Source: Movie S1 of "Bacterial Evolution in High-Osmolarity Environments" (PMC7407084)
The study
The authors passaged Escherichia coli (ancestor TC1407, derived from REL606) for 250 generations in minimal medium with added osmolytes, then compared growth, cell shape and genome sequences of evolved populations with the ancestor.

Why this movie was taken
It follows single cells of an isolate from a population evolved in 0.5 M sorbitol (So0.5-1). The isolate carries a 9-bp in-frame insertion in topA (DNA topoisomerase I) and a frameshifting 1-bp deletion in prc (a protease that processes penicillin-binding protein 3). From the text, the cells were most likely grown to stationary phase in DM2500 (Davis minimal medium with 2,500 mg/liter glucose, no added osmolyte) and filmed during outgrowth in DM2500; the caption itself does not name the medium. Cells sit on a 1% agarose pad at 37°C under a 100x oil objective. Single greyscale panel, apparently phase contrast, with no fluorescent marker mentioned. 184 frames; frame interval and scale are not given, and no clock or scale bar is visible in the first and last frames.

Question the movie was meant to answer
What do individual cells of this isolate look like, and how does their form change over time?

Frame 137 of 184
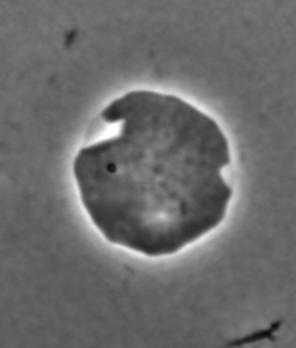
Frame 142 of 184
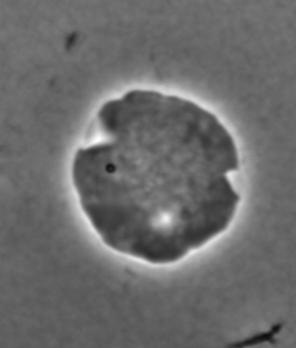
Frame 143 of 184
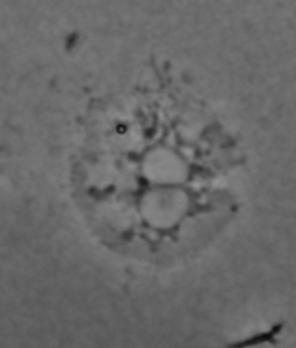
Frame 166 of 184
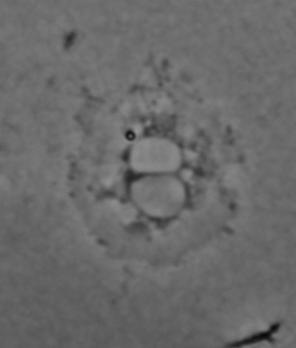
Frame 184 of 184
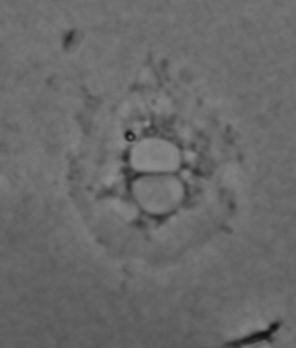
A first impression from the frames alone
Two large sealed vacuole-like vesicles outlive the cell; the upper one has no clear precursor. Seen: within one interval of lysis, two smooth, thin-rimmed bodies about as pale as the medium sit in the cell's centre. The lower one overlaps the pocket visible until frame 142. The upper one lies where frames 137-142 show only a paler, granular core. Each is larger than any pocket in focus before lysis, and both last 40 frames without bursting or fusing. Knowledge: an open infolding of the inner membrane should lose its shape when the envelope ruptures, whereas a closed vesicle can survive. Inference: at least the lower pocket was probably a separate, sealed inner-membrane vacuole, and the upper may have lain out of focus and helped to pale the core. Internal vacuoles in an untreated E. coli isolate are unusual and are not mentioned in the background. The alternative is large vesicles resealed from membrane fragments within one frame interval.

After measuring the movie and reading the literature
Two large sealed-looking vesicles outlast a burst bacterium
When one swollen, spheroplast-like E. coli mutant cell burst, two large pale membrane-rimmed compartments were left pressed together in the debris until the film ended; whether they existed before the burst or formed during it cannot be settled from this film.

What decides this finding, a membrane and periplasm label in a z-stack through lysis, does not exist here, and there is one cell and no second movie. So the vesicles are seen; their origin and sealing are untested.

What is seen is firm. In 1 of 1 lysis event, a swollen round prc topA cell bursts between frames 142 and 143 and two pale, dark-rimmed bodies lie pressed together in the debris, lasting all 42 remaining frames. Their rim contrast at frame 144 is 50 and 41 grey levels, against 10-30 at four debris positions. Focus is steady. They swell by 15-25%, keep a flat shared wall, then shrink slowly. Closed bags would do this, but sealing is inferred.

Did they exist before the burst? The first reader's case was position. The lower pocket does fall mostly inside the lower vesicle (67-93%), and random placement does as well at only 8-11% of positions. But the cell's contents moved: a dark granule jumped about 41 px in that interval. Carried along with it, the pocket would land mainly in the upper vesicle (49-64%) and hardly in the lower (3-17%). One granule may not represent the whole flow, so one vesicle may have had that pocket as precursor, but I cannot say which. The other suggestion, that the pale core hid the upper vesicle, failed: the footprint is no paler than equally deep cell elsewhere, and the core pales smoothly with growth, as phase-contrast shade-off would give. That does not exclude an out-of-focus vacuole, but it gives no support for one.

I put about 50% on at least one pre-existing vacuole, 35% on both, and 40% on resealing or pinching-off during rupture. Fragment annealing is documented in Pseudomonas, though for vesicles of 110-800 nm.

The paper reports spheroplast-like blobs, large periplasmic spaces and lysis; Fig. 6C shows rounding and lysis without vesicles, and Fig. 5 has no lysis. The survivors are not mentioned in the passages read.

The kind is known. In Listeria L-forms most internal vesicles stay intact when the mother collapses, and some look like medium. A Lelliottia vacuole survived protoplast collapse, and enlarged E. coli spheroplasts make everted-membrane vacuoles. What is left as new is a single spontaneous instance in this evolved E. coli isolate.

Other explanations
1. Resealing of membrane sheets, or pinching-off of open infoldings of periplasm, during rupture (about 40%). For: unknown frame interval, no specific upper precursor, strong rearrangement of contents at lysis, and annealing of lysis fragments seen in Pseudomonas. Against: those vesicles were 110-800 nm; these span a large fraction of the cell, and neither holds dark cytoplasm.
2. Outer-membrane-bounded periplasmic bags, matching the caption's 'large periplasmic spaces' (about 8%). For: edge notches look periplasmic and shrink before lysis. Against: both survivors are central; not tested with a label.
3. Focus, splice or optical artefact (about 2%). Against: steady debris sharpness, persistence for 42 frames, weaker contrast at control positions.

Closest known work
Nearest: PMC3368840 (passages opened), Listeria L-forms: most intracellular vesicles released by collapse of the mother cell remain intact. Same outcome; differs in species, L-form growth, and vesicles with nucleic acid and protein.
PMC5123018 (passages opened): Listeria primary internal vesicles look like medium and may hold extracellular fluid; secondary vesicles inside them are released when the mother bursts. Closest in look.
PMC7264237 (opened): Lelliottia spheroplasts have vacuoles and a large periplasm; an artificial vacuole survived protoplast collapse. Differs in penicillin, rich salts and injection.
PMC7582836 (opened): review; E. coli giant spheroplasts make everted-membrane vacuoles (cites Kuroda 1998, not opened).
PMC7991099 (passages opened): antibiotic-treated E. coli becomes large and spherical with vast periplasm and lyses.
PMC4834629 (passages opened): lysis fragments anneal into 110-800 nm vesicles; basis of the main rival.
Left as new: one instance in an evolved prc topA E. coli isolate, with no wall antibiotic mentioned.

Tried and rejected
Rejected on test: the idea that paling of the upper footprint marks a hidden vacuole; pixels at matched depth are as pale. Weakened on test: matching the lower pocket to the lower vesicle by position; contents moved about 41 px at lysis, judged from one granule. Not supported: a focus change behind the loss of pocket brightness at frames 134-138. Discarded measurements: watershed outlines leaking into debris; upper rim fit at frame 143; lower inner fit at frames 143-147, which is unstable; convex-hull areas after frame 138, replaced by the halo-based mask. One script failed and was rerun. A search for E. coli provacuoles did not reach Kuroda 1998.

